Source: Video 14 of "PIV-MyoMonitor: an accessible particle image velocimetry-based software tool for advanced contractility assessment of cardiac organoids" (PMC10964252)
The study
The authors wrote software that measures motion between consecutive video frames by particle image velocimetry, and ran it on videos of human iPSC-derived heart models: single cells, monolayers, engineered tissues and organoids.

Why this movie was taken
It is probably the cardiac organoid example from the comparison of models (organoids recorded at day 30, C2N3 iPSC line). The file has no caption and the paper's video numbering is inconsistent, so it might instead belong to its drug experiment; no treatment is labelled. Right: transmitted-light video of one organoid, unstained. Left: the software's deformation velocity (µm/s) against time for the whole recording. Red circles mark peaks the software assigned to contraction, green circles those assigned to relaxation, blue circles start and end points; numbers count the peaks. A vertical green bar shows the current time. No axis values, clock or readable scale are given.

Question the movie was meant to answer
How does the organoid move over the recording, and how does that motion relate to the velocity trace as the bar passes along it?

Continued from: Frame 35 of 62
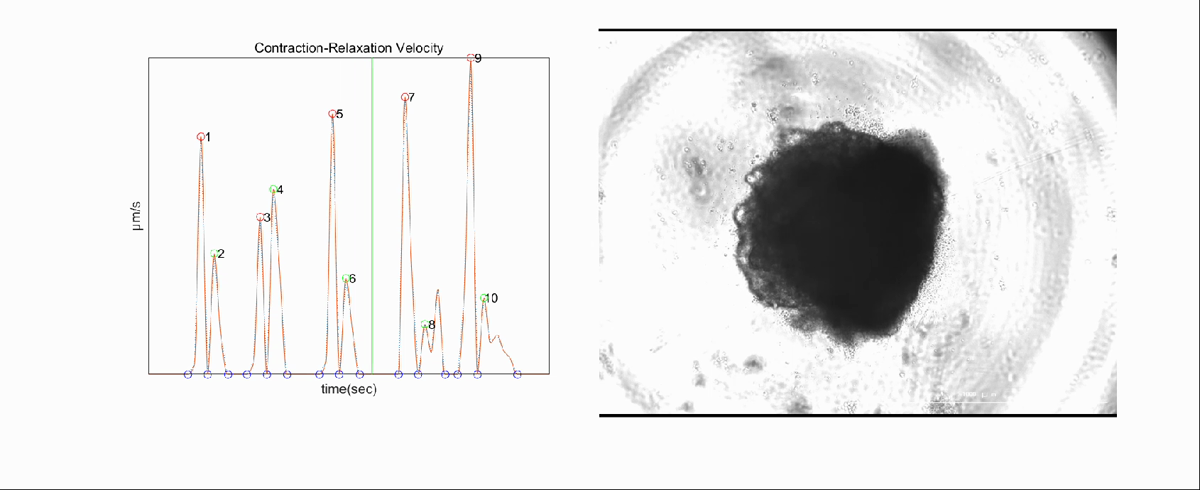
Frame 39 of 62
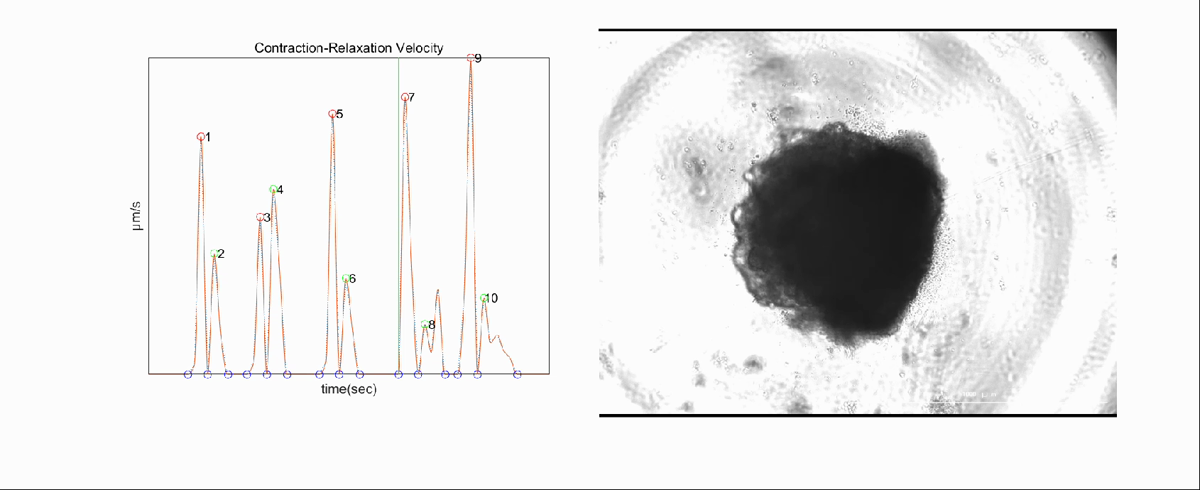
The organoid settles a little further, then starts its fourth beat by frame 39, as cardiomyocytes probably reach threshold and calcium lets myosin pull. Up to frame 37 it creeps toward the lower tip in shrinking steps (frame 38 is a repeat). By frame 39 the scalloped rim, its rounded pockets and the smoother flank all shift toward the scalloped side, by about 0.9% of the organoid's width, the paler band reopens and the darkest core area shrinks by about 1.5%. The upper edge hardly rises. This closely repeats the first half of beat 2, so it is the opening of contraction and not a separate twitch. Nearby debris stays put, arguing against field drift, though tilting remains possible.

The start comes nine frames after that of beat 3, the same gap as between beats 1 and 2.

The bar is only at the start point of peak 7 and the trace still reads zero for this step, although the similar step in beat 2 was registered. The software has therefore missed the opening of this contraction. By analogy with beat 2, a swing toward the upper edge should follow, and it should fall under peak 7.

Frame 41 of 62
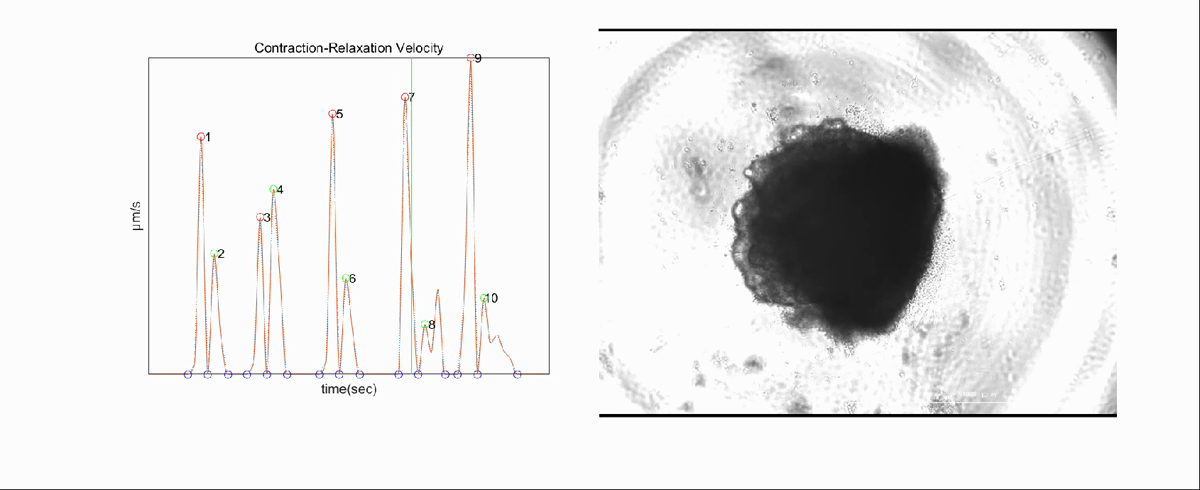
The organoid completes its fourth contraction with the expected swing toward the upper edge. Frame 40 repeats frame 39; by frame 41 the upper edge, the rim's pockets and above all the upper corner of the smoother flank rise, by about 2% of the organoid's width on average, while the lower tip follows less and the lower smoother flank least. Nearby debris stays put. This uneven rise means pivot or tilt plus a slight lengthening from lower tip to upper edge, while muscle probably goes on shortening inside.

The two steps at frames 39 and 41 add up to nearly the same displacement as the single strokes of beats 1 and 3. Beat 4, like beat 2, was simply sampled in two parts, which shows an order within the stroke: sideways first, upward second.

The bar is on peak 7 in frame 40 and on its falling side in frame 41, so the next-step reading holds for this half. The trace thus represents only the second half of this contraction as its contraction peak. Unlike earlier contraction bursts, this one takes another frame to reach its trough, which predicts further movement in the next step.

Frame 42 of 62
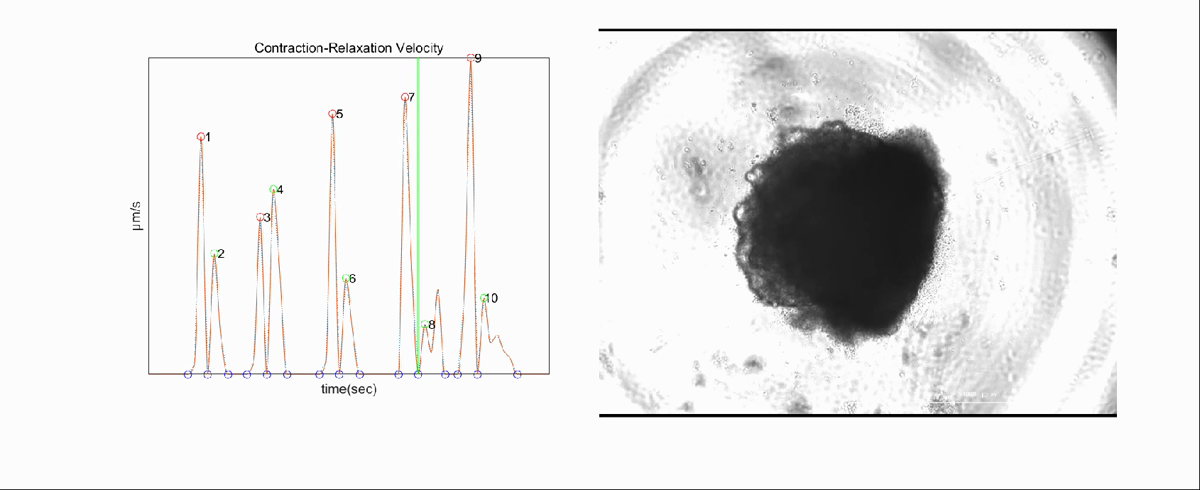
The organoid has already begun to recoil from its fourth beat. The rim pockets, upper edge, smoother flank and lower tip all shift away from the scalloped side and toward the lower tip, by about 1.3% of the organoid's width, and the paler band narrows; the pockets move most, and nearby debris stays put. This undoes much of the last step, so strained tissue is probably springing back as cross-bridges let go, while the body swings back from its tilt. The same direct passage from upward swing to recoil followed beat 2, so any hold at the peak of contraction is shorter than the sampling can show.

The further movement predicted from the falling side of peak 7 has arrived, but it is recoil. Speed carries no direction, so the software has counted the fastest part of relaxation within the contraction burst. That helps explain why peak 8 is so small, without poorer relaxation. The bar is now in the trough, and the trace predicts more recoil in two small stages.

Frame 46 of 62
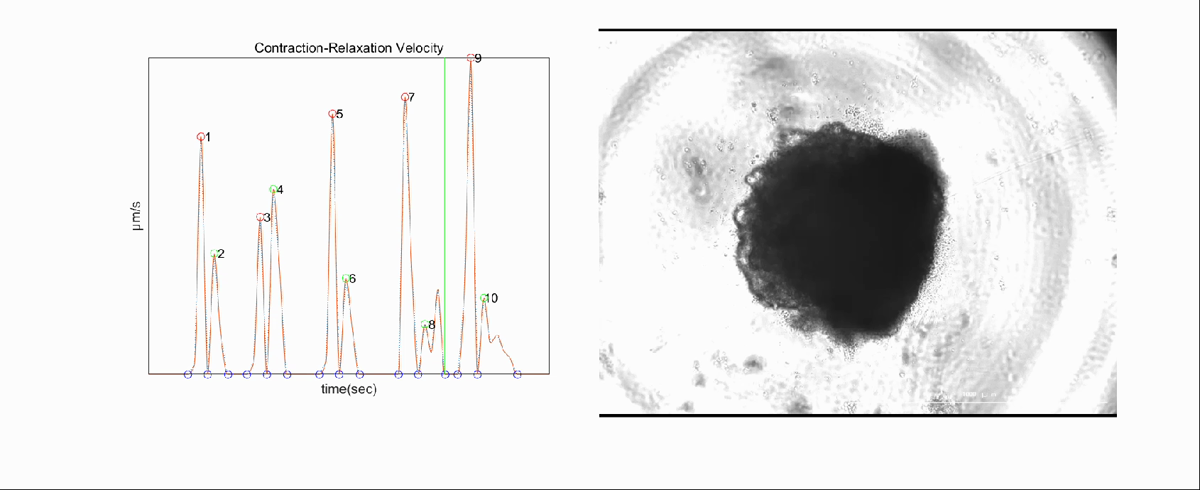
The organoid finishes recoiling from its fourth beat by settling, probably as the last cross-bridges detach and the tilted body sinks back. Frame 43 is a repeat; from frame 43 to 46 the rim pockets, upper edge, both flanks and lower tip move toward the lower tip in steps of about 0.4%, 0.3% and 0.2% of the organoid's width, while nearby debris stays put. Most of the fast recoil had already happened by frame 42, which explains why these steps are small.

The bar passes peak 8 and the larger unnumbered peak, then reaches the end of the relaxation burst. Peak 8 corresponds to the first and largest of these steps. The unnumbered peak corresponds to the smallest, so it does not represent a second burst of relaxation; it coincides with a faint change across the whole picture, background included, and is probably a video artefact. Neither peak measures this beat's relaxation well, because its fastest step was counted with contraction.

This time the trace registers slow settling that it set to zero after the earlier beats, so its threshold is not applied evenly. Only a short flat stretch remains before the next burst.

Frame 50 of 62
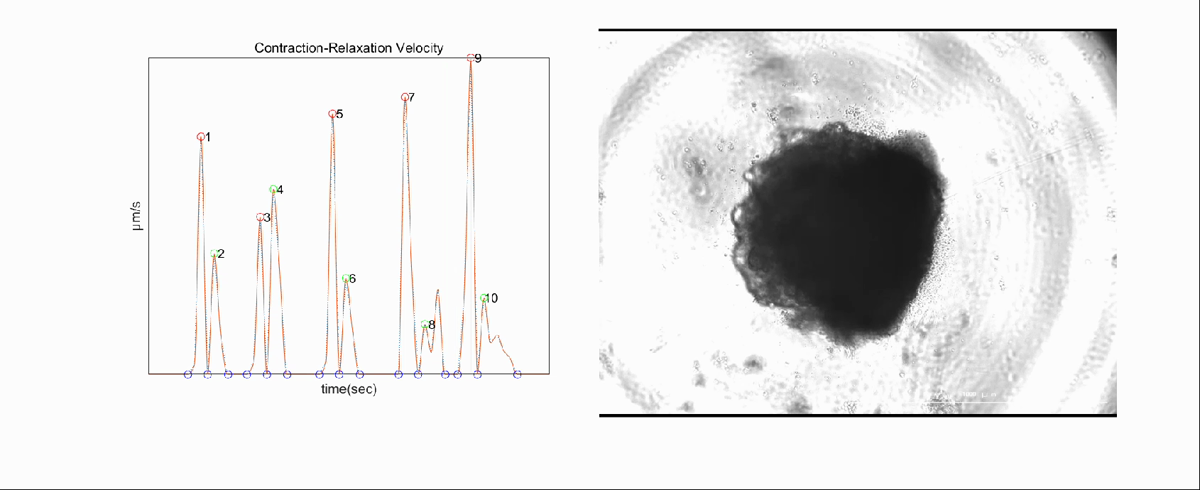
The organoid starts its fifth beat after its settling has nearly faded, with calcium probably rising again and myosin shortening the tissue. It creeps slightly toward the lower tip by frame 48, with frames 47 and 49 only repeats. By frame 50 the scalloped rim with its pockets, the smoother flank and the lower tip shift toward the scalloped side by about 1% of the organoid's width, the paler band widens clearly and the darkest core area shrinks by about 1.5%, while the upper edge hardly rises. This is the same opening step as in beats 2 and 4, in nearly the same size and direction at every landmark, so the contraction follows a fixed sequence. Nearby debris hardly moves; tilt could still expose the rim.

The start comes eleven frames after that of beat 4, which is seven distinct images, within the range already seen.

The bar reaches the start of the burst in frame 48 and is faintly visible on its rising side in frame 49; in frame 50 its pace puts it near peak 9. Unlike in beat 4, the software has registered this opening, as the rising side. A larger step toward the upper edge should follow by frame 51.

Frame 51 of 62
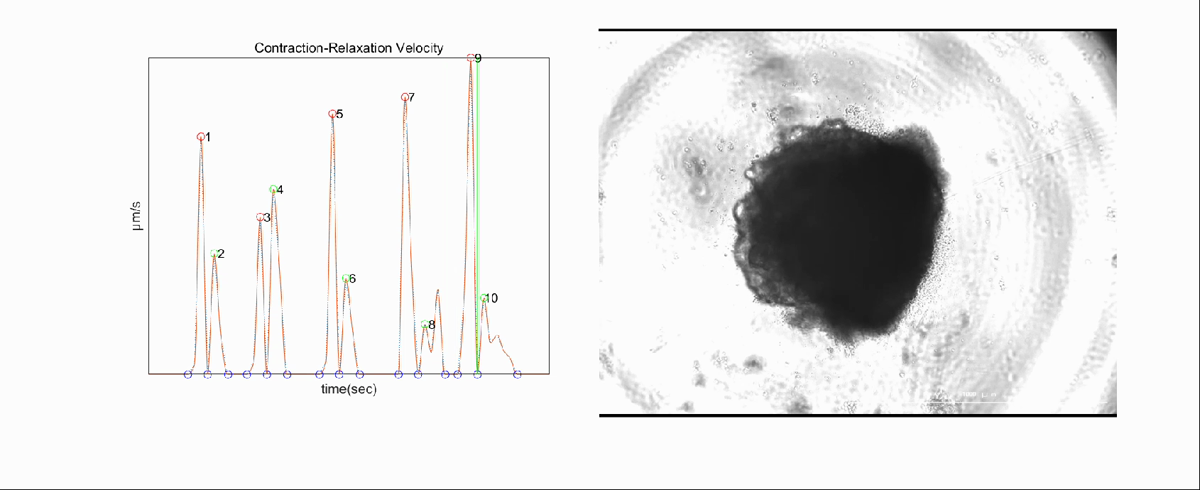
The organoid completes its fifth contraction with the swing toward the upper edge. The upper corner of the smoother flank rises most, the upper edge and rim pockets follow, the lower tip moves less and the lower smoother flank hardly at all; nearby debris stays put. The pockets also ease slightly toward the core. The mean shift is about 1.6% of the organoid's width, so shortening muscle mainly pivots or tilts the body and lengthens it slightly toward the upper edge.

The larger step predicted for frame 51 has arrived. Beats 2, 4 and 5 now all show a sideways shift followed by this upward swing, perhaps because one region shortens first or because tension must build before the body pivots. Beats 1 and 3 showed both parts within one step, as expected if they were sampled at a different moment.

The bar has reached the trough after peak 9, fitting the next-step reading. Peak 9 is the tallest of the recording, yet this step is smaller than the single strokes of beats 1 and 3 and the whole contraction is no larger. Peak height is therefore not a measure of contraction strength here.

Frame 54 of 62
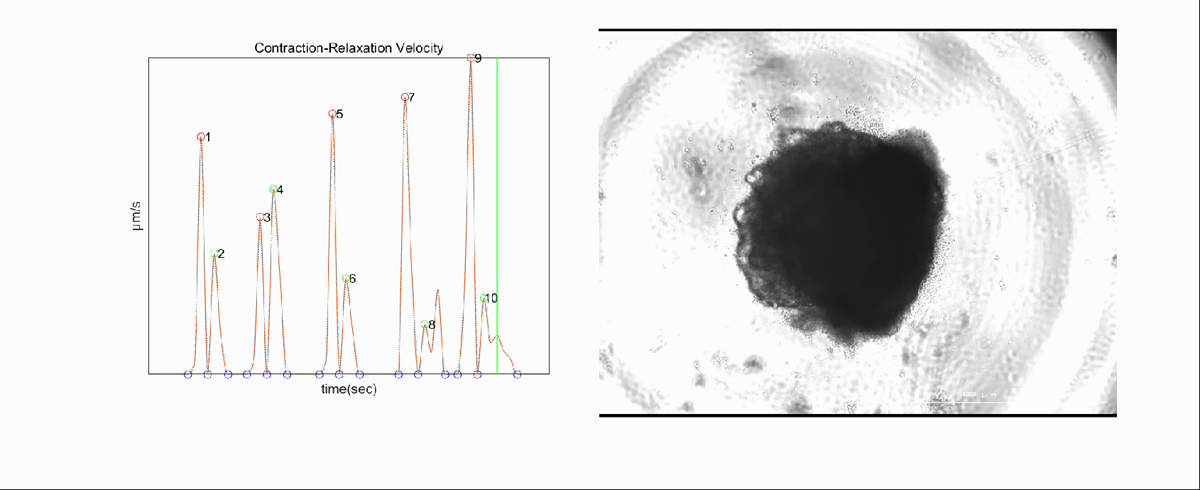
The organoid recoils from its fifth contraction, probably as calcium is cleared and cross-bridges detach. Frame 52 is a repeat of frame 51, so no hold can be read. By frame 53 the rim pockets, upper edge, smoother flank and, less far, the lower tip shift toward the lower tip and slightly away from the scalloped side, by about 1% of the organoid's width; by frame 54 they settle about a third as far again, almost purely toward the lower tip. Nearby debris is still. This is the familiar order of a fast return followed by slow settling of a body tilted or strained by the beat.

The bar passes from peak 10 onto a small shoulder. Peak 10 is only about a quarter of peak 9, though the recoil step is about two-thirds of the last contraction step, so peak ratios overstate how slow relaxation is. The tail ahead makes this the longest relaxation burst, about six frames against three after beats 1 to 3. Those beats were also followed by settling, which the trace cut off at zero, so the longer burst need not mean slower calcium removal.

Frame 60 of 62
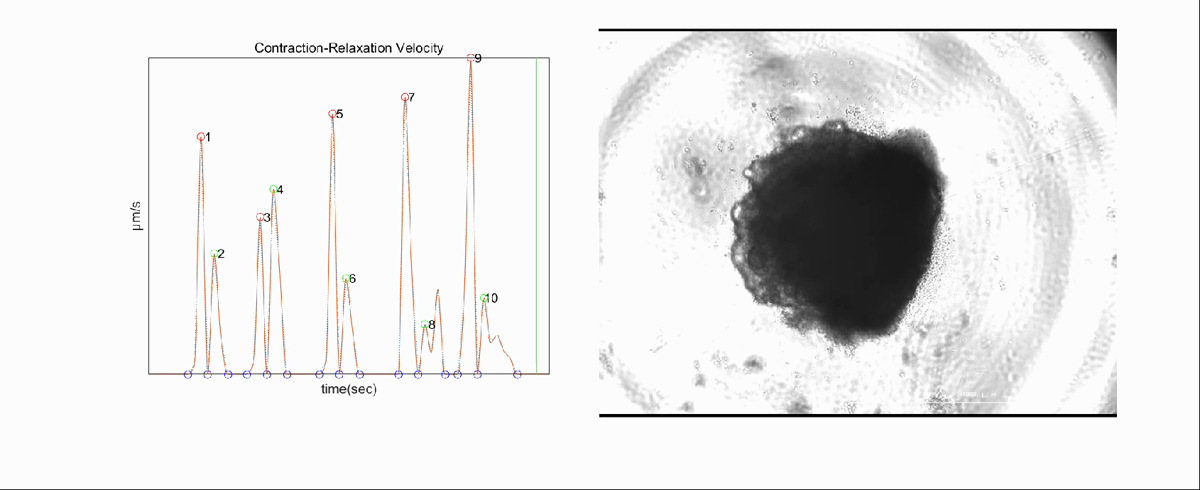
The organoid settles, then begins a sixth contraction that the velocity trace does not register, with calcium probably rising again and myosin pulling. From frame 54 to 59 it creeps toward the lower tip in shrinking steps (frames 55 and 58 are repeats), the settling that followed every earlier beat. By frame 60 the scalloped rim, smoother flank and lower tip shift toward the scalloped side and the body rises toward the upper edge, by nearly 2% of its width, and the paler band reopens, while debris stays put. Sideways and much of the upward movement fall in one step, as in beats 1 and 3. It comes ten frames after the start of beat 5, so pacing continues.

The tail of peak 10 covers only the early part of this settling, so the burst's length reflects where the software stopped counting.

The bar is on flat baseline when the organoid contracts, so zero velocity here is not rest. The software probably drops bursts it cannot complete before the recording ends. A similar rule would explain the unregistered recoil at frame 3, from a beat begun before the recording. The trace's five pairs therefore undercount the beats.

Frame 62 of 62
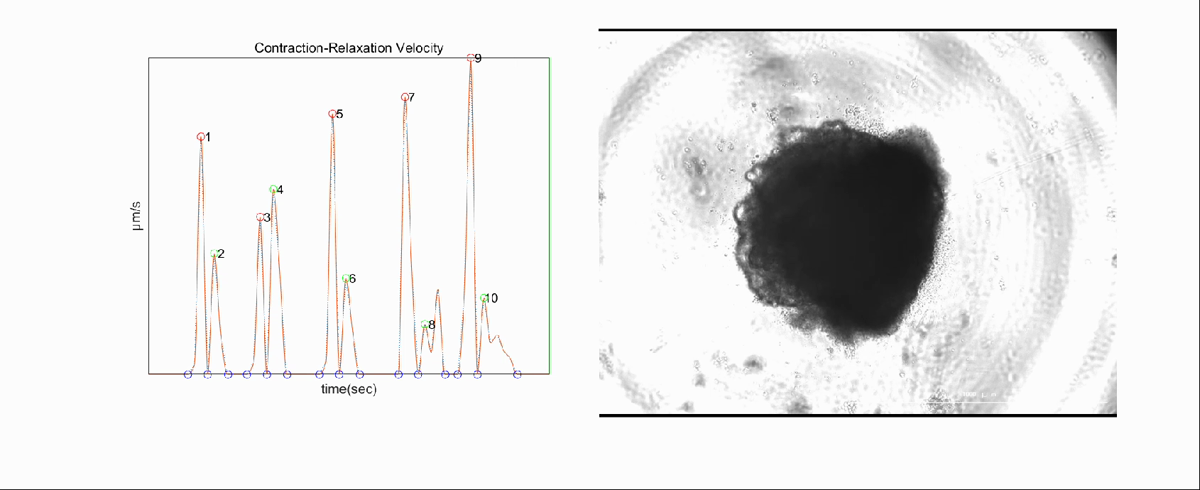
The organoid starts to recoil from its sixth contraction, probably as SERCA and the sodium-calcium exchanger clear calcium and cross-bridges detach. Frame 61 is a repeat of frame 60. By frame 62 the scalloped rim with its pockets, the smoother flank and the lower tip shift back away from the scalloped side by about 1% of the organoid's width and the paler band narrows, while the upper corner of the smoother flank still rises and nearby debris stays put. Sideways return therefore starts before the swing toward the upper edge is complete, so the two parts of the movement overlap in time, as they would if different regions contract slightly out of step or the body swings late. The sideways return also confirms frame 60 as a real beat rather than a passing shift.

The bar reaches the end of the recording on flat baseline, so the trace omits both phases of this beat, which supports, without proving, the idea that the software drops bursts it cannot complete. Over the movie, contractions start nine to eleven frames apart, or six to seven distinct images, so spontaneous pacing is regular as far as this sampling can tell. Peak heights mix shortening, recoil, body tilt and coarse sampling and do not directly measure muscle strength.

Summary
The organoid is a human iPSC-derived ball of heart tissue that beats without visible stimulation. In such tissue, pacemaking cells drift to threshold, gap junctions spread the excitation, calcium lets myosin shorten the cells, and calcium removal allows recoil. Only the resulting movement is visible here, timed in frames because no clock is shown. About a third of the frames repeat the image before, so the 62 frames hold about 41 distinct images.

The movie opens during recoil from an earlier beat, then shows six contractions starting at frames 10, 19, 30, 39, 50 and 60. In each, both flanks shift toward the scalloped side and the body swings toward the upper edge, by about 2% of its width, while a paler band opens between rim and core. Beats 2, 4 and 5 are caught in two steps, sideways at frames 19, 39 and 50 and upward at 21, 41 and 51; beats 1, 3 and 6 show both parts together. Most of the movement is shift and turn of the whole organoid, with little change of shape, so muscle probably levers or tilts it.

Recoil starts with a fast return and continues as slow settling toward the lower tip, which fades but hardly ends before the next beat. No hold at peak contraction can be shown: the apparent holds are repeated images.

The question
The movie answers this partly. The organoid alternates a quick stroke, a slower return and prolonged settling. Peaks on the trace usually coincide with real movement if each value describes the step to the next frame. For beats 1 and 3 the labels also fit: contraction at 9–10 and 29–30, recoil at 11–13 and 31–33.

Elsewhere they do not. The troughs separating contraction from relaxation in beats 1 to 3 fall on repeated images. Peak 4, labelled relaxation, is the second half of contraction (20–21). Beat 4's opening (38–39) is missed, its fast recoil (41–42) is counted as contraction, and the unnumbered peak near frame 45 has no matching burst of tissue movement. The opening recoil (frame 3) and the whole sixth beat lie on zero baseline, as does much slow settling. Peak heights therefore do not measure muscle strength.

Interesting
First, the organoid moves in a loop: sideways, upward, sideways back, then slowly down. Different regions may shorten and release at different times, or a tilted body may swing late and sink slowly. I am fairly sure of the sequence, which recurs in the beats caught in two steps, but not of its cause. Side-on or three-dimensional imaging with fast calcium imaging would separate these.

Second, settling lasts almost to the next beat. Lingering tension, viscous tissue or gravity could each cause it. I am sure it occurs and unsure why. Blocking myosin, or tethering the organoid so that it cannot tilt, would show how much is muscle relaxation.

Third, beats start 9, 11, 9, 11 and 10 frames apart, which is only six or seven distinct images. The pacemaker may be quite regular, and total displacement is similar in the five beats seen whole. I am fairly sure that the apparent irregularity is within sampling error, provided that distinct images were recorded at even intervals. Longer, faster recordings with true time stamps would test this.

